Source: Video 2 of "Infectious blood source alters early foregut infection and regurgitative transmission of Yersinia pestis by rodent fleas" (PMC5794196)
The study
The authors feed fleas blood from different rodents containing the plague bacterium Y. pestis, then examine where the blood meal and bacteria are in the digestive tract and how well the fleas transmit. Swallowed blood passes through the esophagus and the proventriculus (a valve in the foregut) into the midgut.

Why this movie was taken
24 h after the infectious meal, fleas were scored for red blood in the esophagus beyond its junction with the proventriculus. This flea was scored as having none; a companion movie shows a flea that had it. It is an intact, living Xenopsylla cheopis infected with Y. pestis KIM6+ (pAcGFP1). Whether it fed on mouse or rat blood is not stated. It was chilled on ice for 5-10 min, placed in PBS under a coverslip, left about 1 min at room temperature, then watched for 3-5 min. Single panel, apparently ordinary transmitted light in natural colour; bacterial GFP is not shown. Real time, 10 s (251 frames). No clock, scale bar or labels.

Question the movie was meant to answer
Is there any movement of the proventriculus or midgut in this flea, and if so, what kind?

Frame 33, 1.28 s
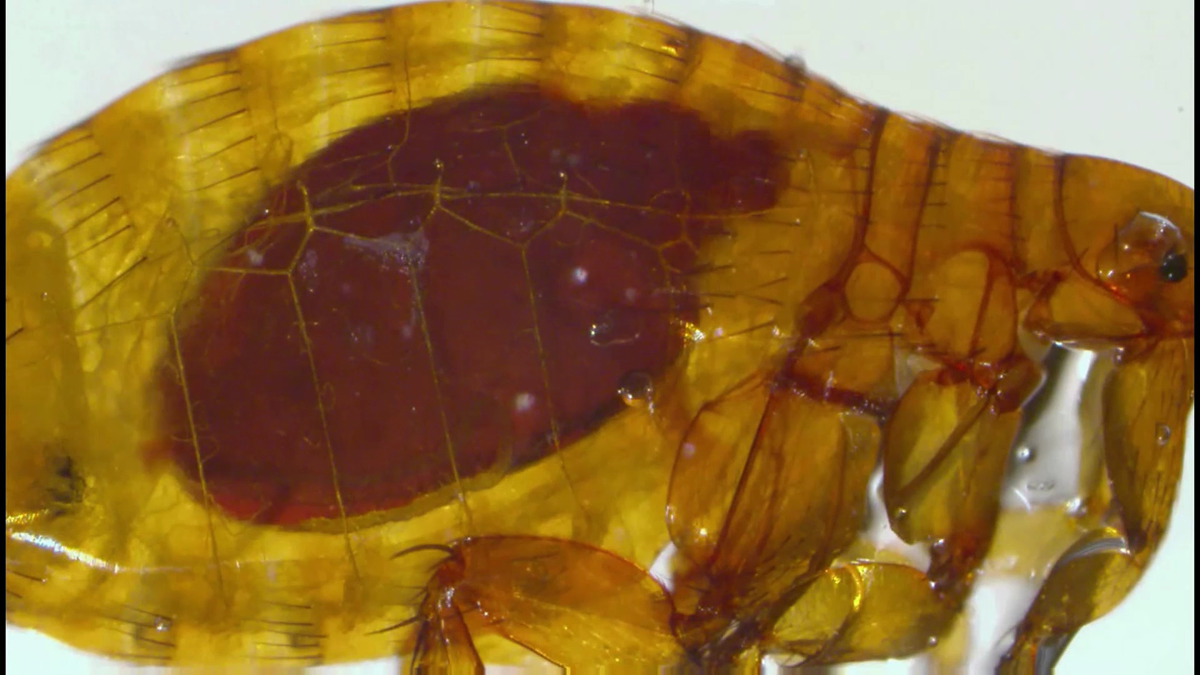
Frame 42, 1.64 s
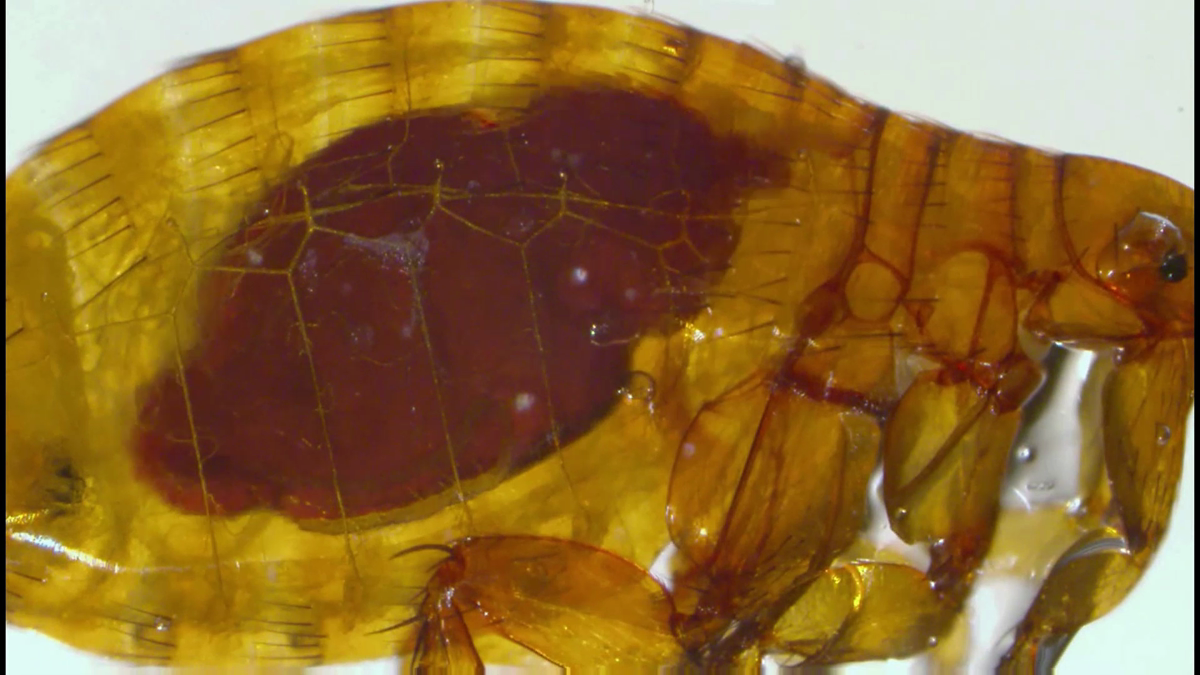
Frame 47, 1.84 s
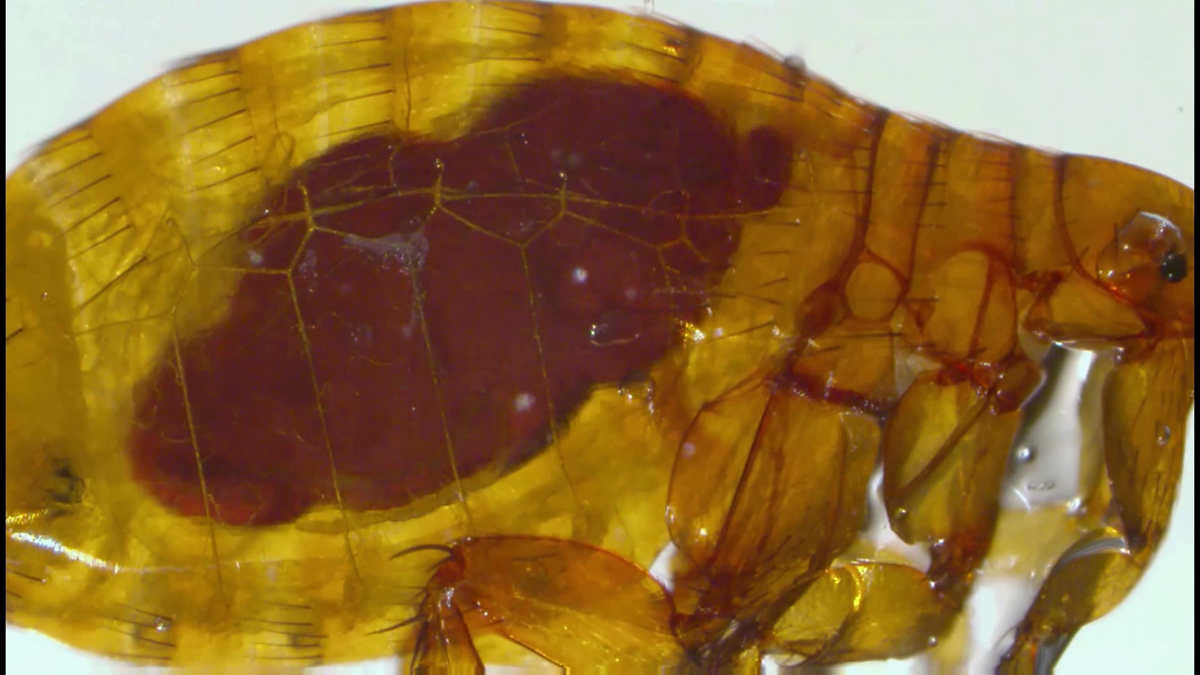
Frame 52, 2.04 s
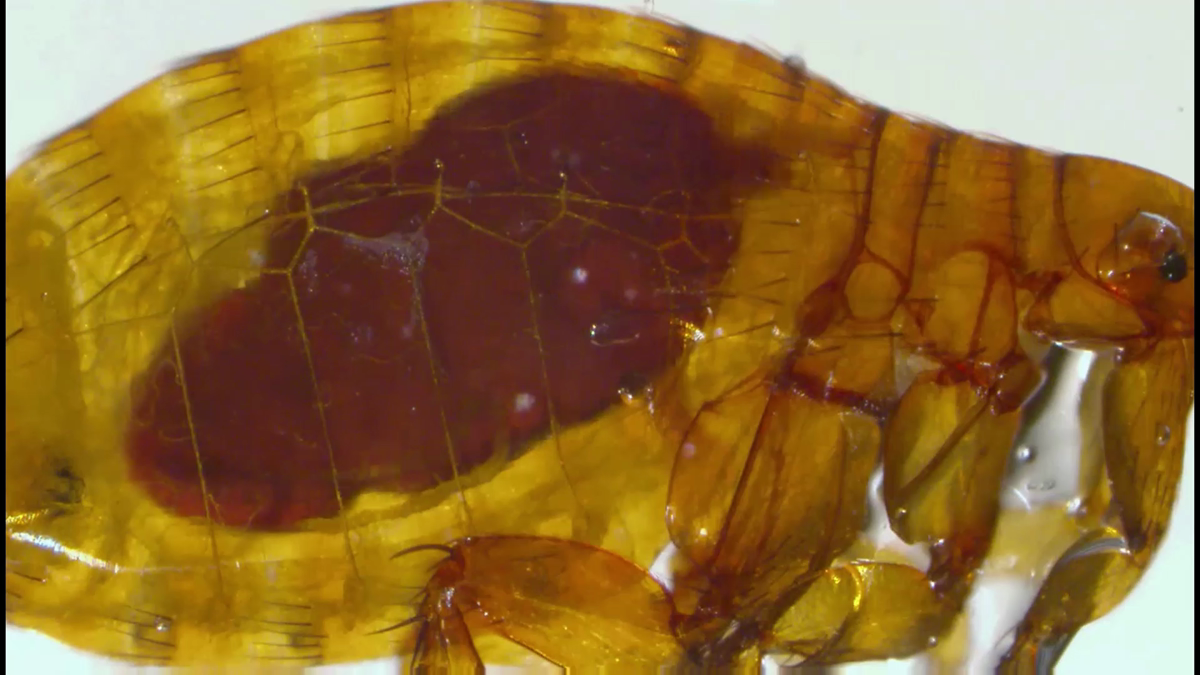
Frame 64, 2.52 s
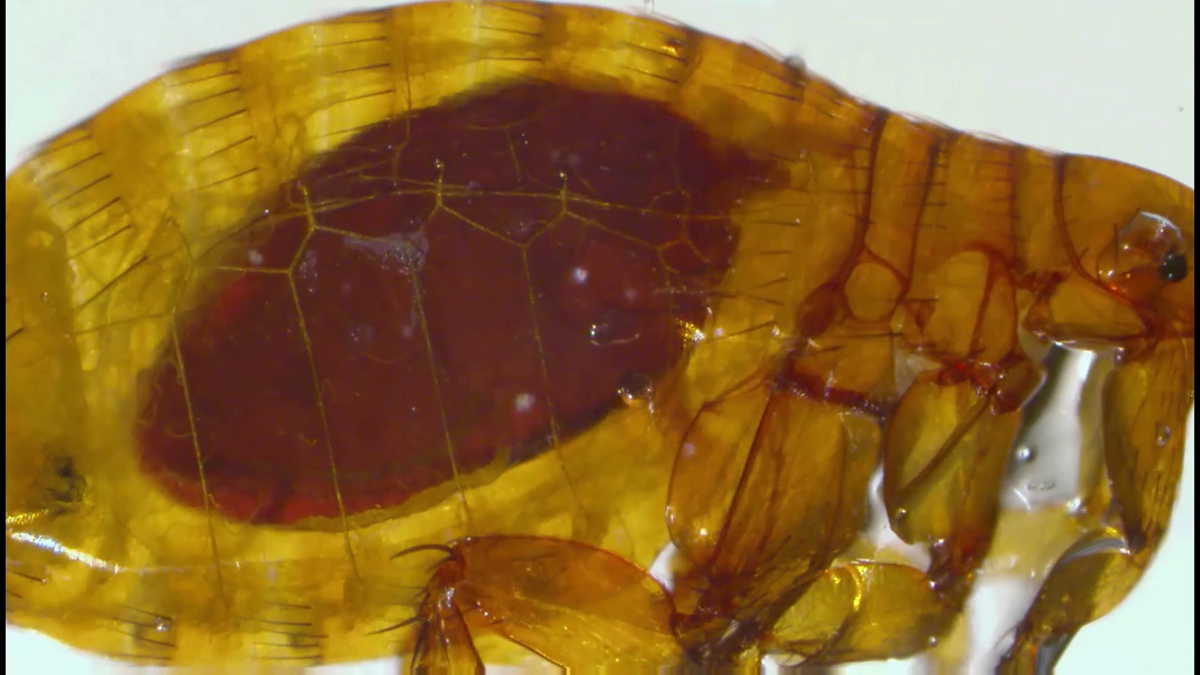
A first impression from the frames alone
Tailward and headward contraction rings collide in one midgut and both disappear. Frames show an indentation moving tailward from the valve end while a second constriction leaves the tail end and moves headward. They merge into one waist near 2.2 s (frames 56-58), which fades, and neither ring emerges on the far side. Established knowledge: excitable waves cancel on meeting because tissue behind each front is refractory. Inference: the flea midgut conducts in both directions and has at least two sites that can start a wave. The background mentions only 'movement', so a headward (reverse) wave and a collision are unexplained and bear on reflux, because a headward ring pushes the meal toward the valve.

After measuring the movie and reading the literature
Opposing gut squeezes meet and vanish in flea
In one living plague-infected flea, one ring of gut contraction starts near the valve and another at the tail end; once, they are seen to run together, merge about 40% of the way from the tail and both disappear, as colliding waves already do in the embryonic chick gut.

The flea midgut is a muscular sac that kneads its blood meal. The question was whether two rings of contraction really ran toward each other and cancelled.

What cannot be tested comes first. Only one meeting was filmed from start to end, in one flea, so a rule that meetings cancel has no replicate; and nothing here records muscle excitation, so refractoriness is untested.

The one event is clear. Outlining the blood-filled midgut in every frame and plotting its edges gives a V between frames 30 and 63. One ring leaves the valve end at frames 30-31 at about 11 px per frame; another appears at the tail tip at about frame 33 and moves headward at about 10 px per frame. They merge at frames 56-60, about 40% of gut length from the tail, and the waist is gone by frame 64 with no ring beyond it. The valve beats evenly throughout, so no edit is apparent inside the event; the movie probably has cuts at 2/3 and 136/137.

The best comparison is one later front ring without a partner. On the dorsal edge it crosses the meeting zone and moves on before the second cut; on the ventral edge it is shallow there. Three measurements weaken the case. Both tail-end rings in the companion movie fade near 33-36% from the tail with nothing meeting them. The lone ring lingers briefly at the meeting place. And the movie opens, in frames 1-2, with a deep waist at nearly the same place whose origin was not filmed; it is not a copied frame. A preferred constriction site may therefore contribute, or an earlier meeting may have occurred there.

I accept the observation and part of the interpretation. In the two fleas filmed, rings travel both ways and start at more than one place; the companion movie shows two waves splitting in both directions from mid-gut. Mutual cancellation in this event is likely (about 0.7); its cause is inferred. A bearing on reflux is not supported, since the headward ring never reaches the front.

The source paper calls this normal peristalsis, and the four figures opened plot no motility. Antiperistalsis in plague fleas is already discussed. Cancellation of colliding gut waves, with the same V, is published for embryonic chick gut and modelled with a refractory period. The searches made found no flea or insect report. What is new is one well-resolved flea example of known behaviour.

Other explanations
1. A mid-gut site where headward rings normally die and waists deepen, with the front ring stopping there for its own reasons. For: S1 tail rings (2 of 2), the frames 1-2 waist, the lone ring's pause. Against: the lone front ring then moves on dorsally to S=-144 before the cut. About 0.2 as the whole explanation.
2. A centrally timed two-ended squeeze. For: both rings start within about 0.1 s. Against: the later front ring has no tail partner. About 0.15, and compatible with cancellation.
3. A purely standing constriction or passive bulging. Against: two linear arms and ordinary duration. About 0.05.
4. Splice or frame-rate artefact. Against: regular valve beat through the event. Below 0.03.

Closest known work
Nearest: PMC5319669 (opened), chick embryo gut: oppositely travelling contraction waves 'annihilated each other', V-shaped endings on kymographs, Λ shapes at origins. Same pattern; differs in animal, age and muscle, and it has many events. Left as new: one filmed example in a flea.
PMC9465477 (opened): refractory-period model in which colliding waves annihilate 'as is observed experimentally'.
PMC8874353 (opened), chick: waves mostly travel both ways from an origin, as in S1; no collision statement found for the words searched.
PMC7185726 (opened), flea and Y. pestis: discusses antiperistalsis moving bacteria toward the proventriculus, so headward waves in fleas are an existing idea; no collision in the passages read.
PMC2933646 (opened), Drosophila larval midgut peristalsis: no collision or two-way wave found for the words searched.
PMC11903454 (opened), chick caecum, and PMC7712620 (opened), fly midgut flow: no match for the words searched.

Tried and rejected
The first S1 kymograph used a badly placed straight axis and was replaced by a curved midline; an earlier S1 run ran out of memory. A fixed dark spur contaminates ventral width near S=140-175, so dorsal speeds are preferred. The 100 px jump of the second ring is rejected as a real fast wave because the valve phase breaks at the same frame. Frames 1-2 as a pasted copy of the collision: rejected. My earlier wording that the lone ring passes 'at full depth' is withdrawn: true dorsally only. Link to reflux: not supported; the headward ring stops at 40%, and this flea was scored as having none.

